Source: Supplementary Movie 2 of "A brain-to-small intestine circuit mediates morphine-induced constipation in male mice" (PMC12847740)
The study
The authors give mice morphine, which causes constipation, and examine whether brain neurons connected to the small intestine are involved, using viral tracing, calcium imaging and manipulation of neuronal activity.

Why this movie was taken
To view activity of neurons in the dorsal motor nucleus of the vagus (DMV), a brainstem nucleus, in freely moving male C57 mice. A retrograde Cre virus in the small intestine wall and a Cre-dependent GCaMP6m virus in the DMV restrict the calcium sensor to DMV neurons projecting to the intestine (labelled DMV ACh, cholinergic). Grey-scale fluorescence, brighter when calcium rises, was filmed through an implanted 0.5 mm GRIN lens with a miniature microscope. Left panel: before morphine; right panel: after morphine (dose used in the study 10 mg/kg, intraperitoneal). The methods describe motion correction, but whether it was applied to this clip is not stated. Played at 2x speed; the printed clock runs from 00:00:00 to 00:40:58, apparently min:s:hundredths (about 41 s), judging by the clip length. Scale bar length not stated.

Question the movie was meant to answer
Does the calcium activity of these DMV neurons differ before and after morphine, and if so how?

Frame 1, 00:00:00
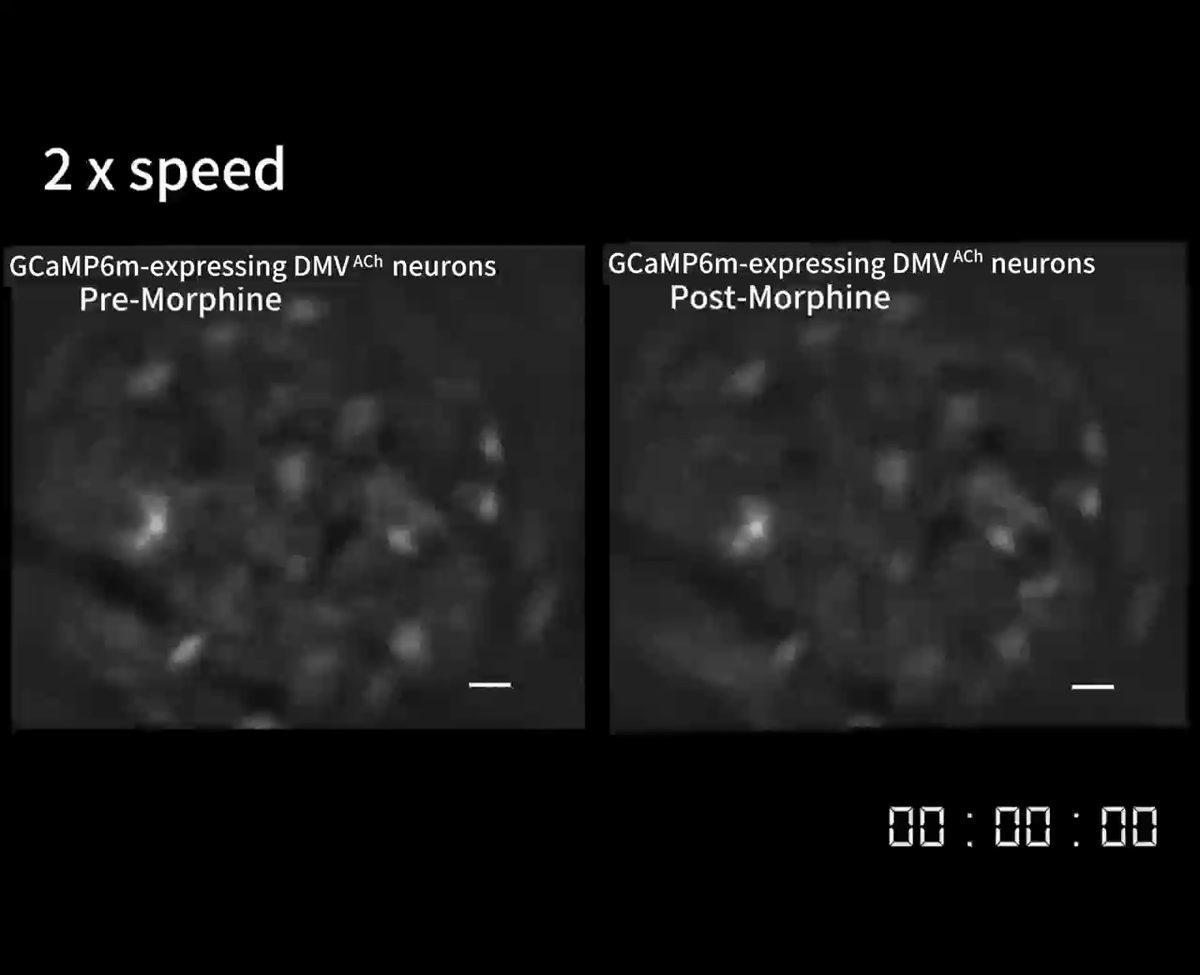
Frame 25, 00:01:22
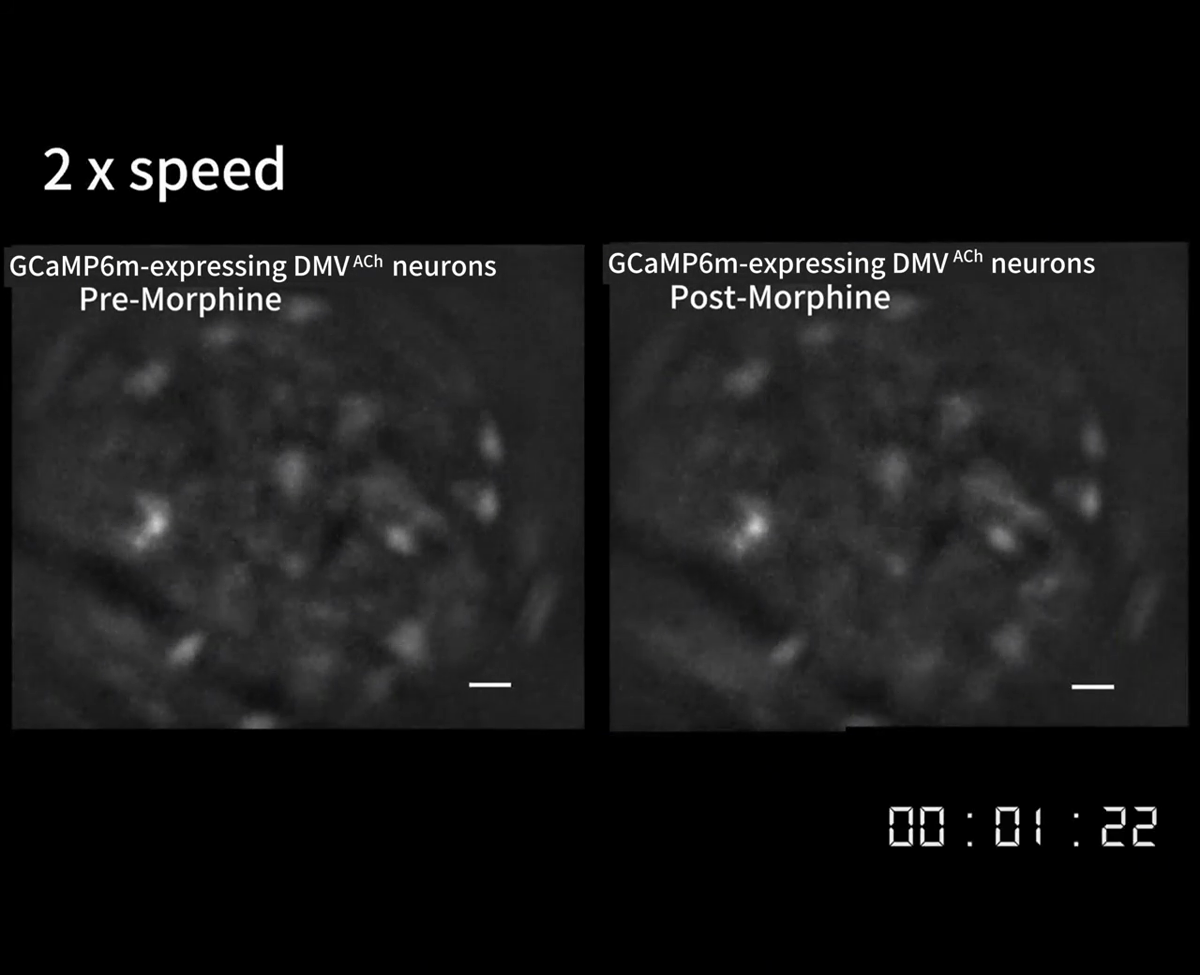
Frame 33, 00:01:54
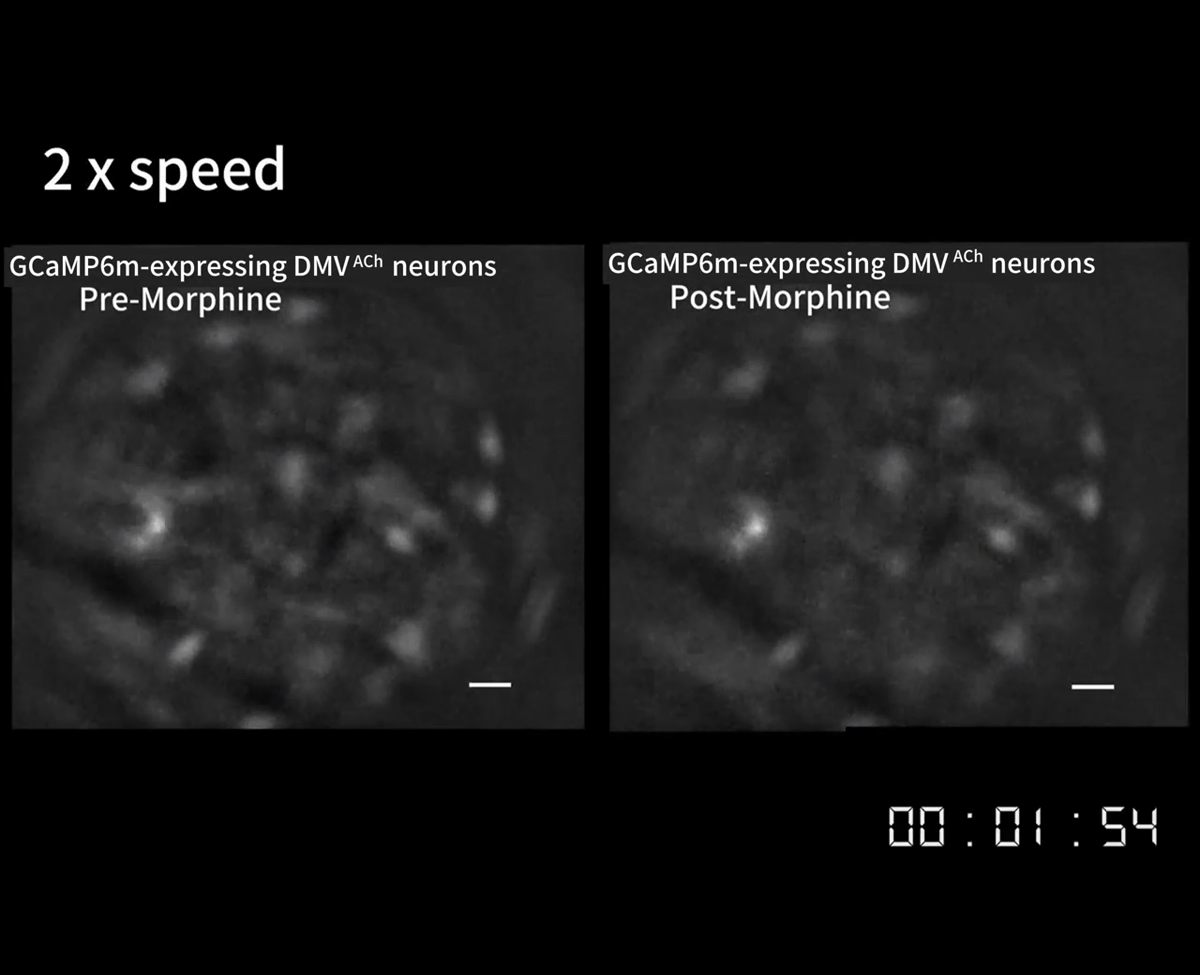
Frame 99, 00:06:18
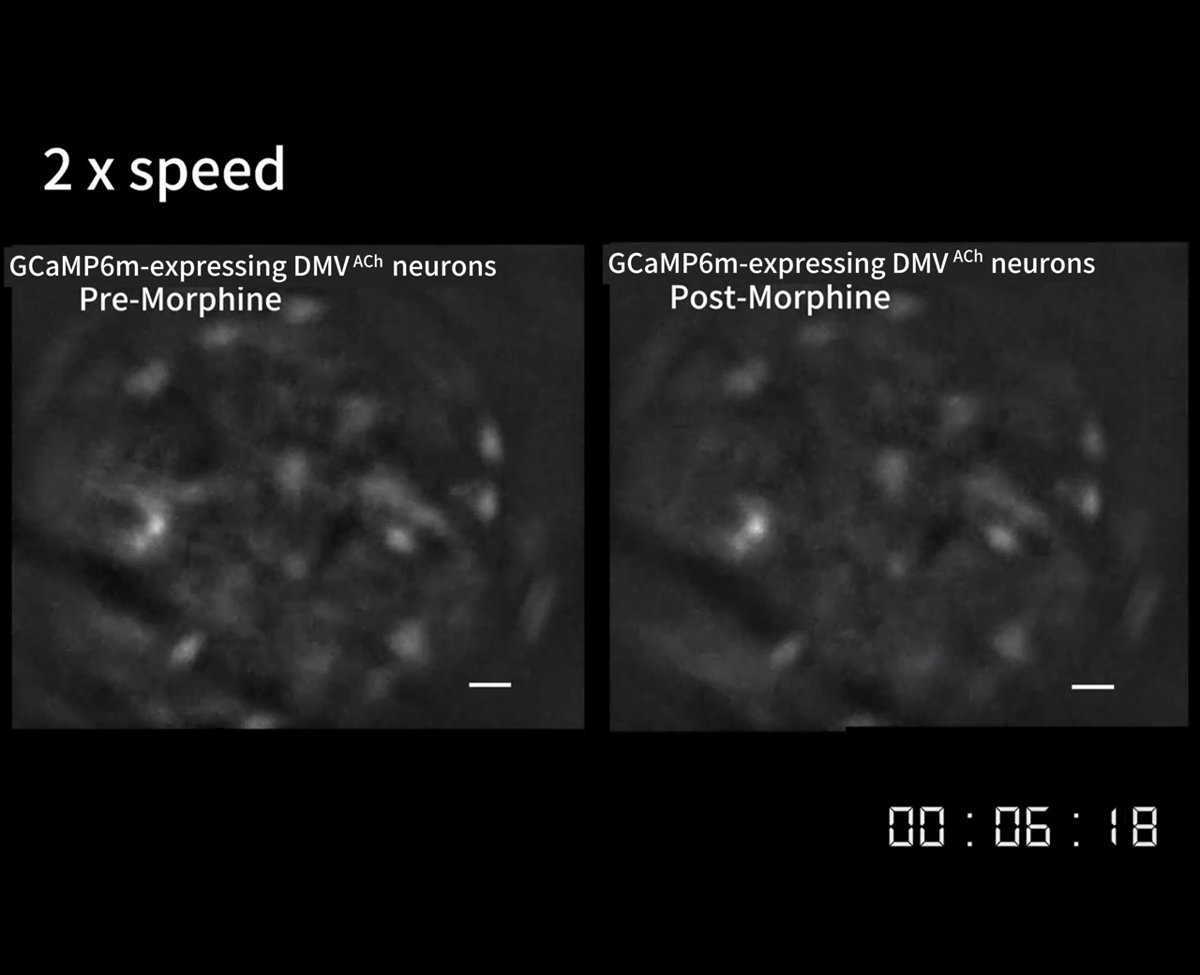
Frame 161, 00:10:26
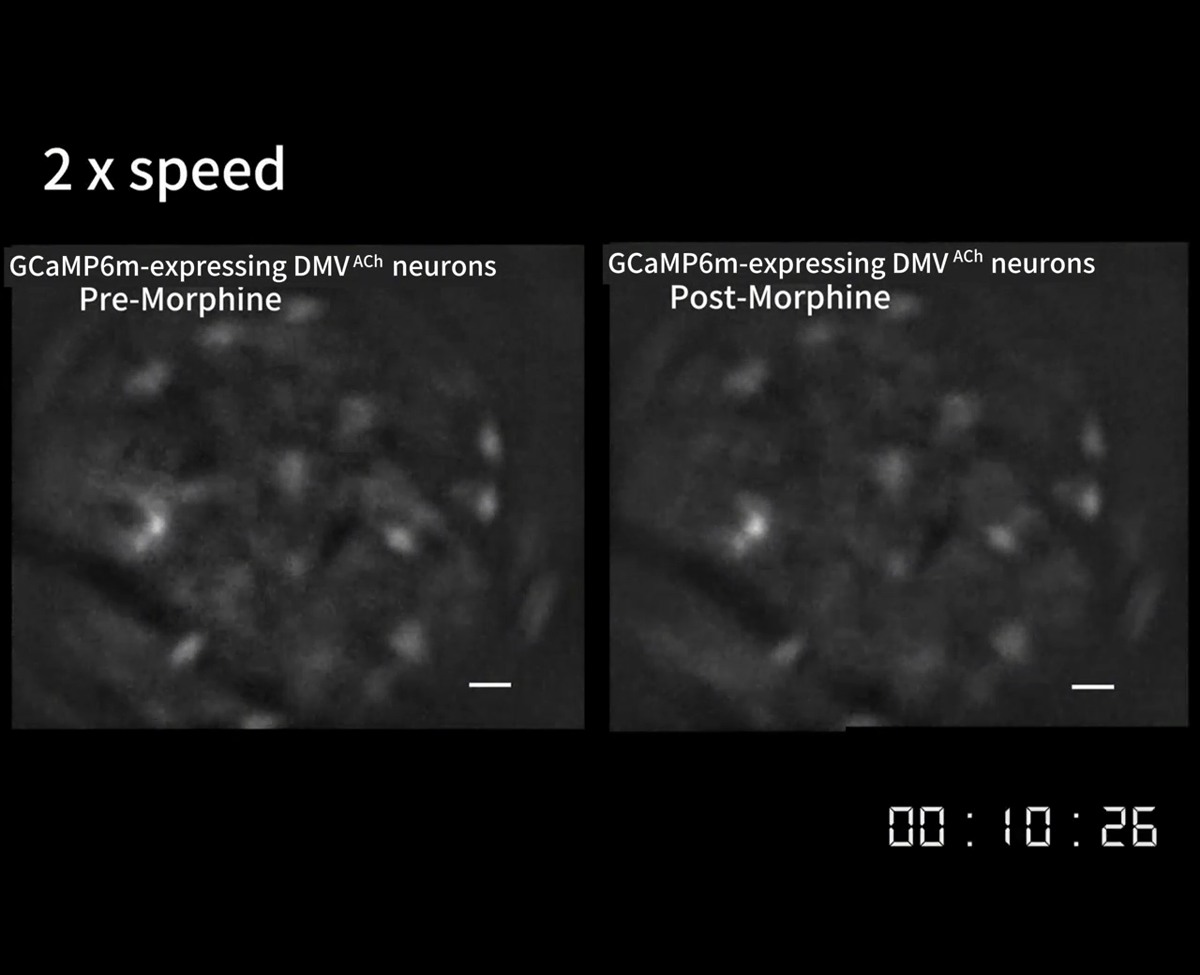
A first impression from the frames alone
The bright, compact neurons hardly change calcium, while nearly all changes come from elongated or process-like structures that are almost invisible at rest. Seen: in both recordings most compact cell bodies hold nearly the same brightness for the whole clip. The elongated profile, curved profile, upper-field band, streaks and lower-field point rise out of diffuse background and sink back into it. Known: slow pacemaking can look like constant GCaMP fluorescence, and overfilled sensor cells can be bright but unresponsive. Inference: the labelled population may contain two functional classes (tonic or sensor-saturated versus bursting with low resting calcium), or the dynamic signal may come mostly from dendrites and axons. Either way, the before/after comparison rests on structures that cell-body segmentation might miss or miscount.

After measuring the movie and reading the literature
Many round neurons steady; dim streaks change most
In one short film of gut-projecting brainstem neurons, seven of ten chosen round cell bodies changed brightness by at most a quarter before morphine, while most of the change came from dim streak-like structures; after morphine the contrast is weaker, and what the streaks are was not tested.

Two tests limit this finding. Choosing sites in one panel and testing them in the other gives no significant difference between active off-body areas and resting-bright bodies (p=0.063 and p=0.35). And no streak could be traced to a cell body, so whether the moving signal is dendritic is untested.

What is seen is narrower than the first reader's title. Before morphine, 7 of 10 chosen compact bodies stay within 25% of their resting signal, while all 7 chosen dynamic sites change by at least 1.8 times theirs. Resting-bright blobs hold 13-29% of the excess variance, against 53-70% in the PVN movie with the same code. After morphine 9 of 10 bodies stay within 19%, but only three dynamic sites are active, and round and elongated active areas contribute equally. Only 9 of 17 active areas before morphine are elongated. So the contrast is a property of this one pre-morphine clip more than of both recordings.

Exceptions matter. One compact body loses 66% of its resting signal in the post clip, and this is its own change rather than spill from the neighbouring streak. Three others dim steadily during the pre clip to their post level, so their lower brightness after morphine is not evidence of a drug effect. Resting contrast and activity are weakly positively related.

DMV neurons are pacemakers in slices, and in striatal cholinergic pacemakers steady firing hides in the baseline while dendrites give the larger transients. Dendrites or out-of-plane neurons are therefore my leading guess. Focus change is the main rival: sharpness follows two streaks before morphine and steps at the onset of one after it, though not at most other onsets. Two functional classes cannot be tested here.

For the paper, little follows. Its traces show brief transients several times a minute, which I do not see in the compact bodies. But transients below about 20% would often be missed, the PVN movie also yields few, the clip is short and its cells are not matched to the plots. The authors state that dendrites, vessels and out-of-focus components are rejected and that about 20 of 30 components per animal were removed. Whether the published comparison rests on streaks is unknown.

Left as new is a modest description of one field. Footprints matched to traces in the full sessions would settle it.

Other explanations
1. Focus or slow brain motion, about 20% as main cause. For: sharpness correlates with D5 (0.68) and D13 (0.84) in pre, D11 starts in post with a sharpness step, and D6 in pre with a small one (0.015, about one SD). Against: sharpness varies by 2.2% in pre; five other pre onsets or profiles do not follow it consistently (-0.53 to 0.12).

2. Two functional classes, about 15%. For: fourfold difference in resting F. Against: rest and range are weakly positively correlated, cross-panel tests are not significant, D8 crosses the classes. No stimulus, nuclear-filling or ChAT data, so it cannot be run here.

3. Haemodynamics, about 5%. For: the authors invoke it for atypical kinetics. Against: multi-fold rises exceed what I expect from absorption (inference).

4. Low-baseline contrast and site selection, a contributor. Ratios inflate dim sites and sites were picked for change; the cross-panel tests show how much weaker the effect is without that choice.

5. Overfilled or autofluorescent compact cells, about 5%. Fits the steadiest bodies, not D8.

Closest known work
Nearest, PMC6338468 (opened): freely moving microendoscopy of striatal cholinergic pacemakers. Same: steady firing hidden in baseline, dendritic transients larger than somatic, much signal outside somata. Left as new: a descriptive instance in one DMV movie, with discrete streaks rather than diffuse neuropil, compartment unproven.

PMC3547309 (opened): commentary on DMV pacemaking and calcium entry in slices; no in vivo imaging.

PMC6664352 (not opened, abstract): review of soma, axon and dendrite calcium signals.

PMC12847740 (source, opened). Four searches found no other in vivo DMV calcium imaging; not proof of absence.

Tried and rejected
Morphine dimming of compact cells: rejected for 3 of 4, whose pre-clip drift already reaches the post level; only D8 is left, n=1. D8 as bleed from D6: rejected by the gap in the change profile, though r=0.81 leaves shared input or one neuron possible. Inverse link of resting brightness and activity: rejected. Brightest cell plus D5 as one neuron: not supported. Few fast events as DMV-specific: rejected. Translation drift and repeated frames: rejected. Comparing event rates between classes: cannot be done with this detector.

